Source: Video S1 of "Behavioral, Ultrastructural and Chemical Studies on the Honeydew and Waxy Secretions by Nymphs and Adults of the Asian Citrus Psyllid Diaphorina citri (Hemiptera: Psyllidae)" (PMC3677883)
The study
The authors watch how nymphs, adult males and adult females of this sap-feeding insect excrete honeydew (sugary anal waste), and examine the excretions and the area around the anus by electron microscopy and infrared spectroscopy.

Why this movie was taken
It records anal excretion by adults of each sex. Insects from a healthy laboratory colony, not infected with the citrus greening bacterium, feed on excised young sweet orange leaves, males and females kept separately. Filmed in colour through a stereomicroscope with a video camera; no stain or fluorescent marker. Four clips are joined in sequence: two of one male, one of a female, and one of another female (the one to watch is at lower right). All were recorded in real time; male clips play at normal speed, female clips at 1/16 speed. Total 1 min 52 s. A red clock is printed at top right; because separate clips are joined, it should not be read as one continuous recording. No scale bar seen in the first and last frames.

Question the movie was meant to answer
How do adult males and females move their bodies when they excrete, what does the excretion look like, and where does it end up?

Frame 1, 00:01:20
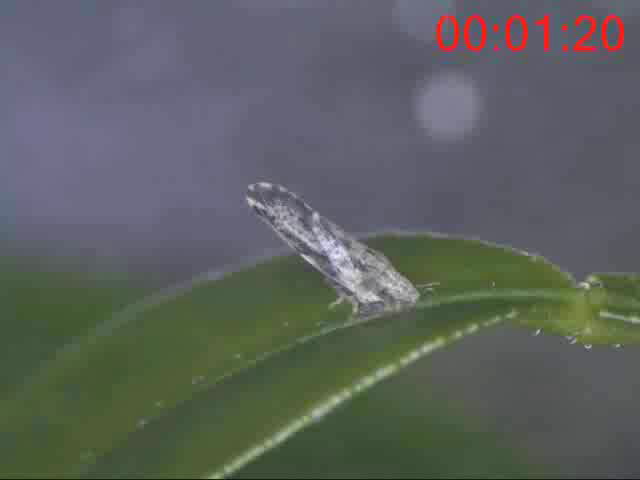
The Asian citrus psyllid lives mainly on phloem sap, which it draws through stylets pushed into the leaf's veins; recordings from other work show that adults also drink xylem sap for long periods [PMC6037740]. Phloem sap is rich in sugar and poor in amino acids, so sap feeders generally take in large volumes and must void the surplus sugar and water from the anus as honeydew. That waste is a hazard: it is sticky, and it can foul a small insect and support mould. From other work, the waxy coat on honeydew is made by the ring around the anus of nymphs and adult females, not of males [PMC4368535]. The movie therefore probes how each sex moves its abdomen, what form its honeydew takes, and how far from the body it lands.

Here one adult stands beside the midrib of a young citrus leaf, its head low and facing the petiole, its antennae forward and its hind end raised steeply. This is the species' typical feeding stance; in other work, insects immobilised in it always had their stylets extended [PMC3608565]. It is therefore probably feeding, although the stylets cannot be seen and the sap could be phloem or xylem. The folded wings hide the abdomen and anus, and this view does not tell me the sex. No excretion is visible at the wing tips. Small bright specks dot the leaf along the midrib behind it; they could be earlier honeydew or features of the leaf surface.

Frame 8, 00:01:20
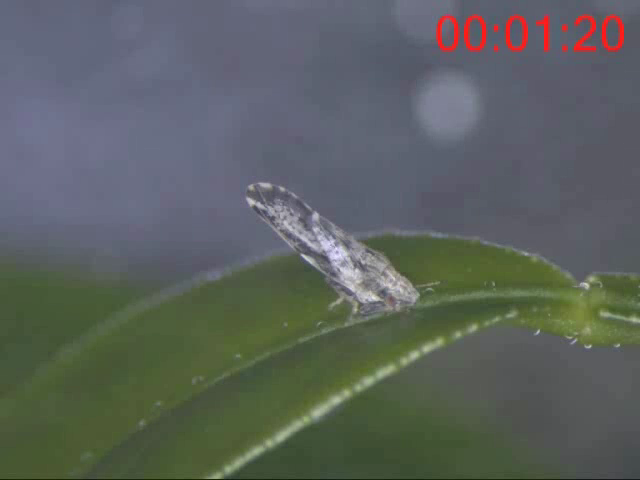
The psyllid holds its feeding stance without any visible movement: its head stays low beside the midrib, its wings stay folded and raised, and no honeydew appears behind it. The clock has not advanced, so this pause says nothing about how often it excretes. The sharper picture now shows its reddish compound eye close to the leaf. That fits a head lowered to put the mouthparts against the vein, although the stylets remain hidden and sap uptake is still an inference.

The bright specks along the midrib now need a different reading. Several look like short, curved projections, and similar ones stick out from the leaf base and petiole. They are more likely fine plant hairs than the earlier honeydew I allowed for, so they should not be counted as evidence of where this insect's waste lands.

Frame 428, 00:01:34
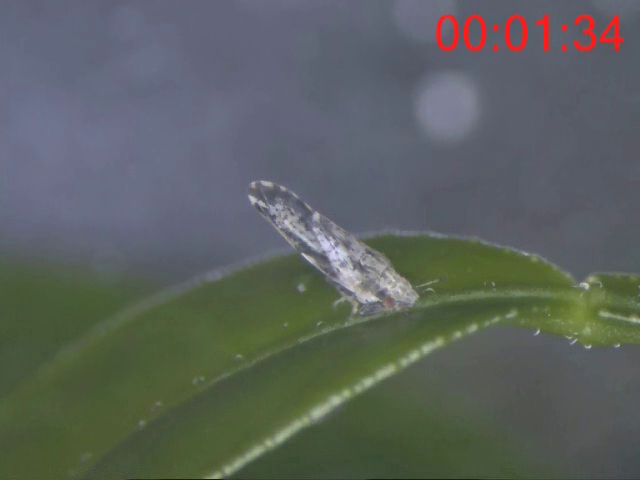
The psyllid excretes honeydew and sets it down beside itself, while its head and feet stay in place. At 1:27 a bright speck of liquid appears at the abdomen tip below the folded wings. Over about the next second the tip slides out and the speck swells into a clear sphere, about a fifteenth of the insect's length across, so most of the filling comes before the main downward bend. The abdomen then bends toward the leaf with the drop at its end. Just after 1:30 the tip reaches down to the blade and the drop's glint is lost; within about half a second the tip lifts away, leaving the drop on the leaf just behind the hind legs. By 1:31 the abdomen is back under the wings, and the drop is still there at 1:34. From speck to placed drop takes about three and a half seconds.

Gut and rectal muscles probably push the liquid out while abdominal muscles aim the tip. The drop stays on the anus through the swing, so surface tension probably holds it until contact with the leaf pulls it off; the drop is clearly placed, not thrown. Bending down before release keeps the sticky waste off the wings, but not far from the feeding site.

The clear, apparently uncoated drop and the clip order point to the male, which lacks the female's wax ring.

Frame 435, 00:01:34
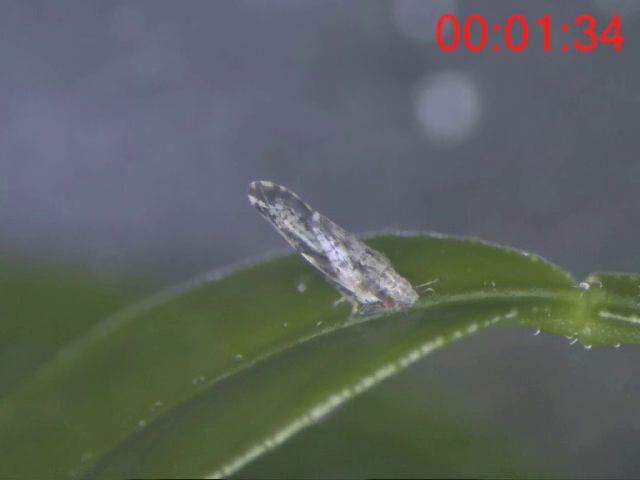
The psyllid has returned to its resting, head-down stance and does nothing new here: the wings stay folded and raised, the abdomen tip stays hidden beneath them, and no second drop appears. The clock has not advanced, so this stillness gives no measure of the interval between excretions.

The honeydew drop remains on the leaf blade just behind the insect, with no visible spreading or shrinking. It probably stays beaded because the waxy leaf cuticle resists wetting while adhesion holds it in place, though so short a view cannot test that. The head and legs have kept the same position beside the midrib since before the excretion, which fits an insect that can void waste without pulling its stylets out of the vein, but the mouthparts are still not visible.

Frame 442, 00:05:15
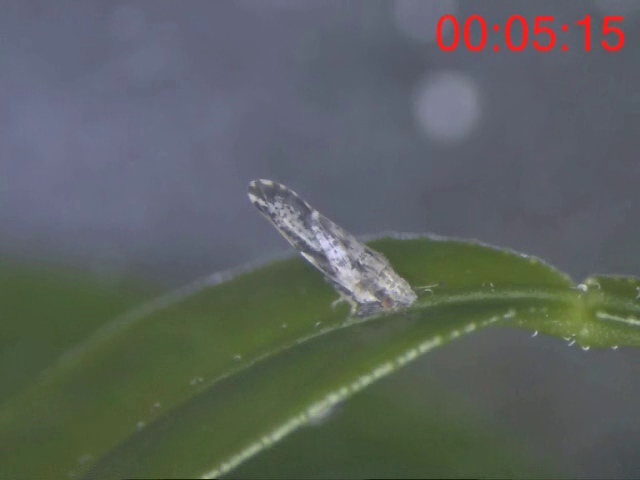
The psyllid is still in its feeding stance at the same spot on the same leaf, which fits the start of the second clip of the same male and strengthens the earlier reading of its sex. If the clock keeps the original order, he has held or returned to this site for several minutes, as expected of an insect drawing phloem from one vein, but the time between the clips is not shown and his stylets remain hidden.

The honeydew drop that lay behind his hind legs is gone, although it was still beaded just before the cut. Its water may have evaporated, leaving a sugar film too thin to see, or the drop may have run off or been removed; its loss was not filmed. The specks along the midrib have stayed put, supporting their identity as plant hairs. A pale patch beneath the near leaf margin is now clearer, but it was faintly present before and cannot be identified as the missing honeydew. No new excretion has begun.

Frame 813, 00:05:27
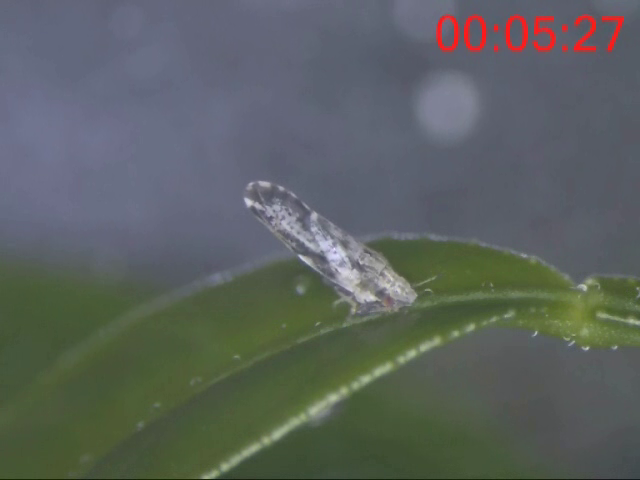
The male repeats the same excretion routine, which suggests a fixed motor pattern rather than a chance movement. He stays still until 5:21, and at 5:22 a speck of liquid appears at the abdomen tip. By 5:24 the tip has slid out beneath the wings, pointing rearward with a clear sphere at its end. By 5:25 it has swung down and set the drop on the leaf, and by 5:27 the abdomen is hidden again with a clear bead close behind him. From speck to placed drop takes about three seconds, close to the three and a half of the first clip.

The drop swells from a speck to nearly full size in under a second as the tip leaves the wings, before the abdomen bends down to the leaf. He therefore probably expels most of the fluid first and aims afterwards. The bead lands almost exactly where the first one lay, as a repeated abdominal movement from an unmoved stance would produce. His head and legs hold their place, again consistent with voiding without interrupting feeding. The bead looks clear, with no obvious white coat, as expected without the female's wax ring. If the clock is continuous, about four minutes separate the two drops, but unfilmed excretions could lie between.

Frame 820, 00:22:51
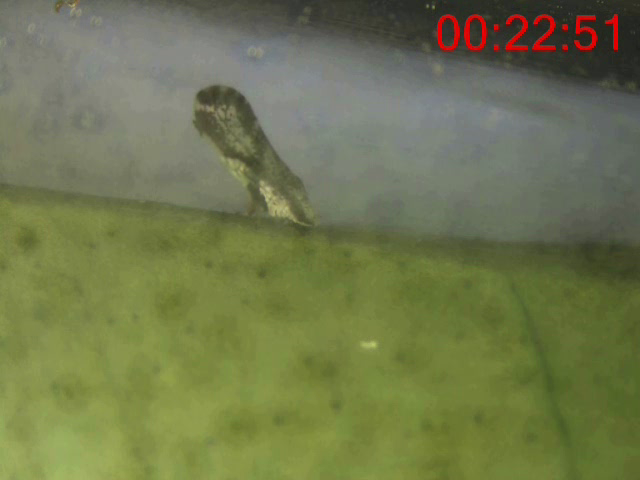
The subject is now a female, going by the clip order, and she holds the same stance as the male: head down against the leaf, wings folded, hind end raised steeply. This is a different insect on another leaf, so nothing here continues the male's behaviour, and his last drop cannot be followed. Both sexes probably feed this way, although her mouthparts are hidden.

No honeydew is leaving her yet. A small dark point juts from beneath the wings near their tips; it could be her abdomen tip or just the wing edge. From other work, her wax-bearing ring around the anus should coat the waste, so a whitish pellet is expected rather than the male's clear bead.

One bright, pale fleck lies on the leaf some distance from her. It could be an earlier waxy pellet, but a glint or debris is equally possible. The darker spots within the blade are probably citrus oil glands.

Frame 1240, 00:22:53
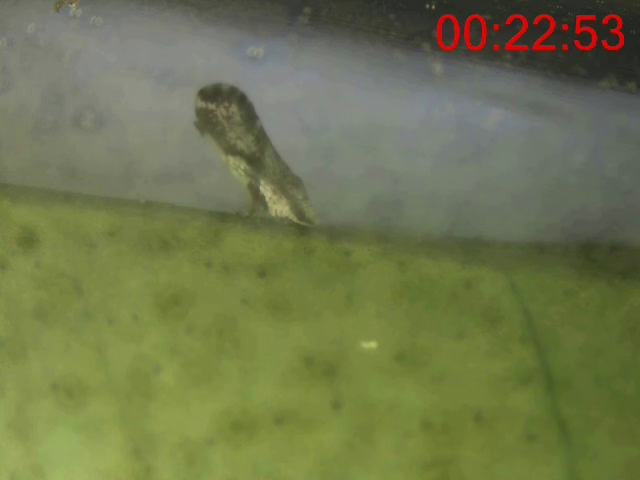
The female keeps her feeding stance and does not visibly excrete: her head stays against the leaf, her wings stay folded and raised, and neither her abdomen nor any pellet emerges. By its own clock this clip is slowed about eightfold, so the stillness covers less than two seconds of her life and says nothing about how often she voids waste. She is probably still taking in sap while honeydew collects in her hindgut, but neither process can be seen from outside.

The small dark point beneath her wing tips has not moved. That fits a wing edge or an abdomen tip at rest, and gives no sign that she has begun the rearward extension that preceded the male's drops. The pale fleck on the leaf also keeps its place and brightness, so it was there before any excretion filmed in this clip, and its origin remains open.

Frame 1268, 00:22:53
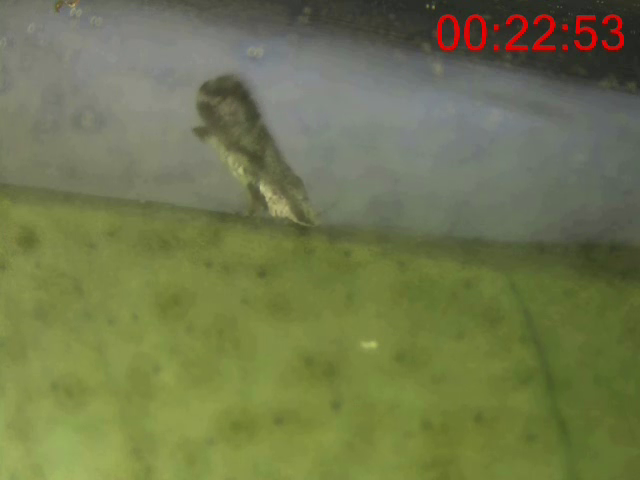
The female begins to move, probably starting an excretion. Her wing tips and hind end lift slightly, while the dark point beneath them pushes outward from the body. This point now looks like her abdomen tip rather than the wing edge I had left open, because it moves away from the wings instead of simply travelling with them. Her head stays against the leaf, so she seems to pivot about her front end, which would let the stylets stay in place if she is feeding.

The movement starts gently and then quickens: the hind part of the wings becomes smeared while the leaf stays sharp, so her body is moving too fast for the camera to freeze. By the clip's own clock all this takes about a tenth of a second. Leg or abdominal muscles could be raising the hind end, and the wing lift may clear space for the abdomen. Unlike the male at a comparable early stage, she shows no drop at the tip, and no pellet has been released yet.

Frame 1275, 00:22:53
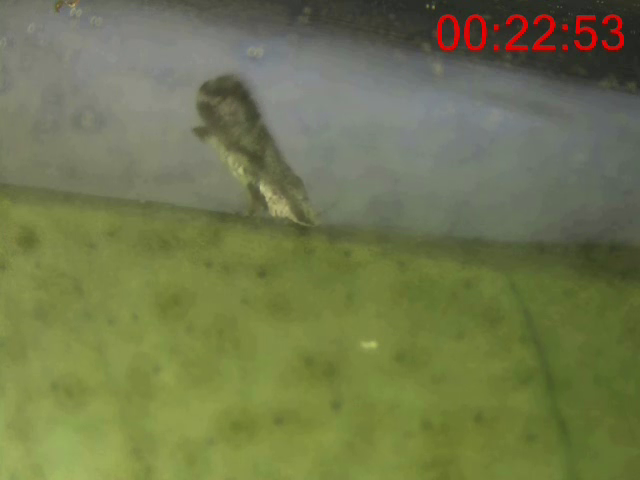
The female shows no new movement: her hind end stays lifted, the abdomen tip juts beyond the wings by the same amount, and no drop or pellet has appeared. This should not be read as a pause in her excretion. The motion smear on her wings is unchanged, which a truly still insect would not show, so the slowed playback is probably holding one recorded instant.

Her abdomen is therefore probably still in mid-swing, and whatever her rectal and abdominal muscles do next falls between recorded images. That hints at an action much faster than the male's excretion, which took several seconds at normal speed, but the release itself has yet to be seen. The pale fleck on the leaf has not moved, so it is not a product of this movement.

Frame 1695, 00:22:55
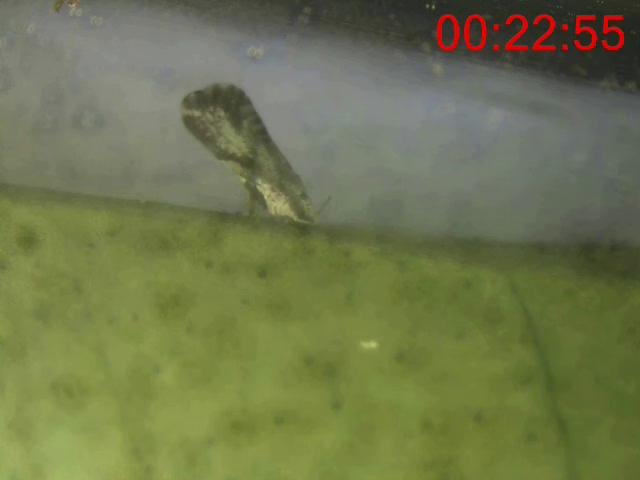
The female pushes a pale pellet up between her wings, parks it there, and then gets rid of it, using three quick cycles of the abdomen in under two seconds. In the first, the tip withdraws beneath the lifted wings and no pellet can be made out. In the second, the tip juts out on the underside, withdraws, and a pale mass rises through the back edges of the wings, which part around it. The pellet then sits rounded between the wing tips for about half a second. In the third, the tip juts out on the underside while the pellet stays put, then withdraws, and the pellet vanishes at once, leaving the wing tips spread.

The order suggests that the upward return of the abdomen does the work, first lifting the pellet through the wings and then knocking it off. A related psyllid does this: females hold the ball between the wings, bend the abdomen down, and propel the ball with a fast upward thrust [PMC4368535]. Here the contact and flight fall between images. No new pellet lies on the visible leaf and the old fleck is unchanged, so this one probably travelled out of view, unlike the male's drop, set down beside him. Its pale, compact look fits a wax coat that keeps honeydew from sticking to her wings, though wax cannot be identified here. Her head stays at the leaf, so feeding could continue.

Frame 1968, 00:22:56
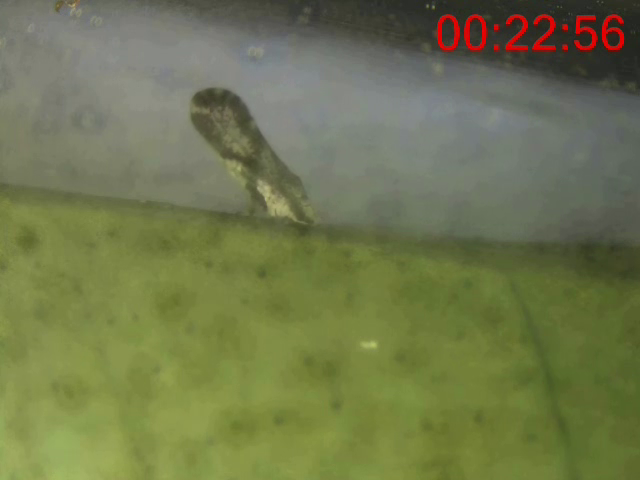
The female is recovering from her excretion and returning to rest. Her wing tips, still broad and squared off just after the pellet vanished, draw into a narrower, rounded outline as her hind end sinks slightly. Most of this happens early in the interval, then she holds still, so the settling takes about a second or less by the clock, with no further stroke of the abdomen.

The narrowing probably means that wings parted during the flick are closing roof-like over the abdomen again, although a slight roll of the body could look similar. Parting them may have given the abdomen room to swing and kept the waste clear of the wings. The thin antenna at her head comes in and out of view, but her head stays against the leaf, still compatible with uninterrupted feeding.

No second pellet emerges and none has landed on the visible leaf, which still fits ejection out of view.

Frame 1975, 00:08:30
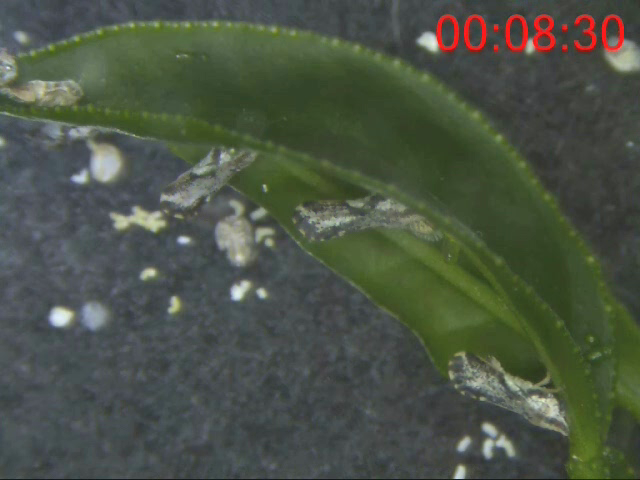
A new clip shows several adults sharing one young shoot, presumably all females because the sexes were kept apart. The one to watch sits near the leaf base with her head against the stalk or midrib and her hind end pointing out past the leaf edge. She is probably feeding, and no waste is leaving her yet.

What the group has left behind is more telling. Pale pellets lie scattered on the surface around the shoot, with several short rods near the watched female, while the visible leaf is almost clean. That supports the earlier inference that females throw waste clear of the feeding site, although no pellet can be assigned to one insect and some may have simply fallen.

Many pellets keep rod, curl or clumped shapes instead of spreading as a liquid would. A wax coat, known from other work, probably stiffens their surface as they are squeezed out. The larger greyish bodies are different and remain unidentified.

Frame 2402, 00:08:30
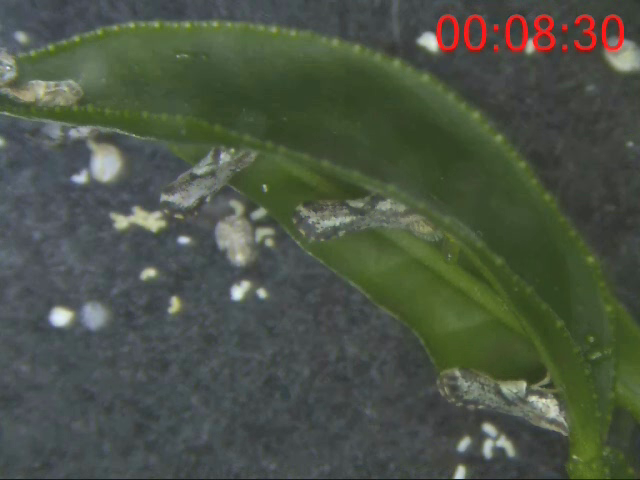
The watched female starts a sudden movement, probably the opening stroke of an excretion. She is nearly still for most of this slowed interval, except that the small pale projection on her leg-bearing side pushes slightly further out. Then her hind end swings away from the leaf and the projection disappears. It is probably her abdomen tip, bent down toward the leaf and then pulled up beneath the wings, the same down-and-up order as the first female's strokes. Her head and legs keep their places at the stalk, so she again seems to pivot about her front end.

Her wing tips now show a smeared, doubled edge, so she is probably still moving even at one-sixteenth speed. The swing itself takes about a tenth of a second, which fits a fast muscular stroke rather than the male's slow bend. As the tip goes in, a pale angular edge is left exposed closer to her legs.

No pellet is visible at her tip, and the rods beside her are unchanged, so they predate this movement. Her neighbours stay still, giving no sign of a shared disturbance.

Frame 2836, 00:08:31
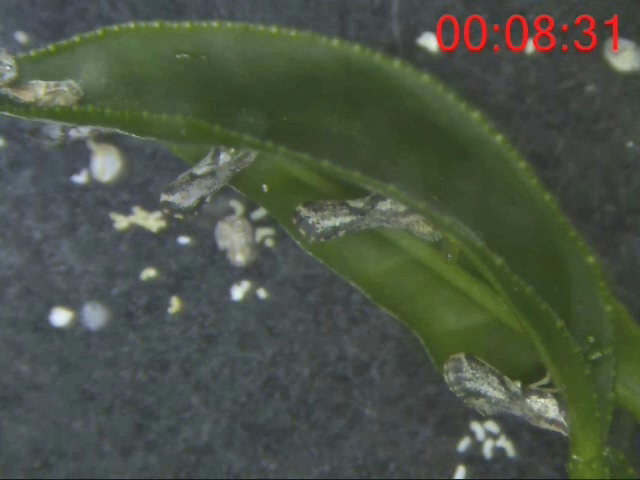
The watched female squeezes out a stiff white rod between her wings, holds it there, then shoots it off the leaf, all in about two-thirds of a second by the clock. Her hind end tilts back toward the leaf blade as the rod emerges on the wing side, opposite her legs, and lengthens to about a seventh of her body length. It then slips partly back, leaving a stub gripped at the wing margin. Her abdomen tip reappears on the leg side while the stub stays where it is, so the stub is the pellet and not the abdomen. The tip draws in again, the wings blur, and the rod shows as a pale streak running from the wing margin to the surface beyond. In the next recorded image a new rod lies at the end of that streak, beside the older ones.

The streak lasts a single recorded image, about a sixteenth of a second, so this is a fast throw quite unlike the male's slow placement. Bending down, then driving the tip up against a pellet parked between the wings, repeats what the first female did and what is described in a related psyllid [PMC4368535]. The pellet lands about a fifth of a body length from her wings, as seen from this angle, and keeps its rod shape, as expected of wax-coated honeydew. At least one rod there can now be assigned to her, and its neighbours are probably hers too. Her head stays at the stalk, so she may still be feeding.

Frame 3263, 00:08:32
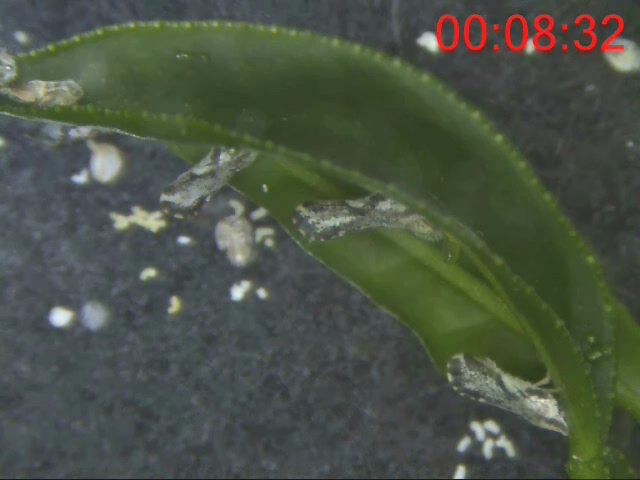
The watched female keeps stroking her abdomen after the pellet has gone, then returns to rest. The ragged wing margin near the rods first becomes smooth, and the abdomen reappears along her leg-bearing side. It then draws in again, exposing the angular edge near her legs, and her wings smear in another rapid movement. By the end the abdomen is back beneath the wings, its pale outline reaching rearward from the legs. All this takes roughly a second by the clock.

This is the same down-and-up cycle that lifted the pellet and then threw it, but now it releases nothing visible, and the rods beside her, including the new one, are unchanged. The reversible switch of the abdomen from the leg side to beneath the wings confirms that the tip is swinging, not that the wings have shifted for good. An empty third stroke may shake off residue, clear the gap between the wings or reseat them; an incomplete second ejection is also possible. The first female showed no such extra stroke after her pellet had gone. Her head and legs stay at the stalk.

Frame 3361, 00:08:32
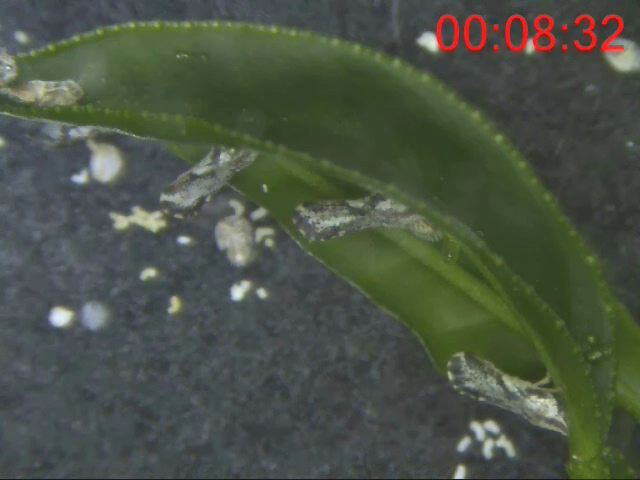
The watched female has settled back into her feeding stance and makes no further full stroke: her wings are folded and her head and legs keep their places at the stalk. Her abdomen tip shows as a small projection on her leg-bearing side, then sinks slightly back toward the wings, probably a last adjustment to rest. Slowed playback makes this only a fraction of a second, so it cannot show how long she rests between excretions.

No second pellet appears, and the rods beside her are unchanged. That weakens the idea that her last stroke was the start of another ejection and leaves shaking off residue or reseating the abdomen and wings as likelier, still unproven, explanations.

The rods also keep their separate, stiff shapes, including the one assigned to her, as expected if wax coats the honeydew. They lie off the leaf, whereas the male's clear drops were set down on the blade close behind him. Her neighbours also stay still, with no visible excretion.

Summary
Adult psyllids, probably feeding on sap, void surplus sugar and water as honeydew while the head stays at the plant. The male, identified by clip order, rested beside the midrib at 1:20. At 1:27 liquid appeared at his abdomen tip and swelled into a clear drop; the abdomen bent down, and just after 1:30 the tip touched the drop to the leaf and withdrew. He repeated this at 5:22–5:26, in about three seconds and on almost the same spot. The first female's hind end lifted and blurred at 22:53. At 22:54 a pale pellet rose between her wing tips and was held there; at 22:55 the abdomen bent down and returned, and the pellet was gone. She settled by 22:56. The second female swung her hind end at 8:30. At 8:31 a stiff rod emerged between her wings, was held while the abdomen bent down, then streaked to the surface off the leaf. A further stroke released nothing, and she was resting at 8:32. Sap uptake and rectal contraction were never visible. In other work, wax from the female's anal ring coats her honeydew [PMC4368535].

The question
The movie answers the question well for these individuals. The male extends his abdomen, fills a clear drop at its tip, bends down and places it on the leaf close behind him (1:27–1:31 and 5:22–5:26). Females push a pale, compact pellet up between the wings, bend the abdomen down, then stroke it up as the pellet leaves (22:53–22:55 and 8:30–8:31). The landing place is best shown by the second female: a streak runs from her wings to a new rod off the leaf, about a fifth of a body length away in this view. The first female's pellet was not seen to fly or land. The contact that launches a pellet is hidden, wax cannot be identified, and one male and two females are too few to generalise.

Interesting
1. The second female's new rod joined a tight group of similar rods, and the male's second drop landed almost where his first had lain. Both sexes may void with repeatable aim, he by placing and she by throwing. I am moderately confident, because only one throw and two placements were seen. Mapping landing sites of many excretions on a clean surface would test this.

2. Both females parked the pellet between the wings while the abdomen bent down, then lost it as the abdomen came back up. A related psyllid does the same [PMC4368535], so the parked pellet may act as a target for a fast thrust. I am confident of the order but not of the contact. High-speed filming from two angles, with the wings gently held open in some insects, would show whether the wings are needed to hold and launch it. The second female's empty stroke afterwards may be cleaning.

3. All three insects kept their heads in place throughout excretion, so feeding may continue uninterrupted. I am confident of the posture and much less so of the feeding, which in adults can be from phloem or xylem [PMC6037740]. Electrical recording of stylet activity, synchronised with video, would show whether ingestion persists through each stroke and whether the interval between drops tracks sap uptake.

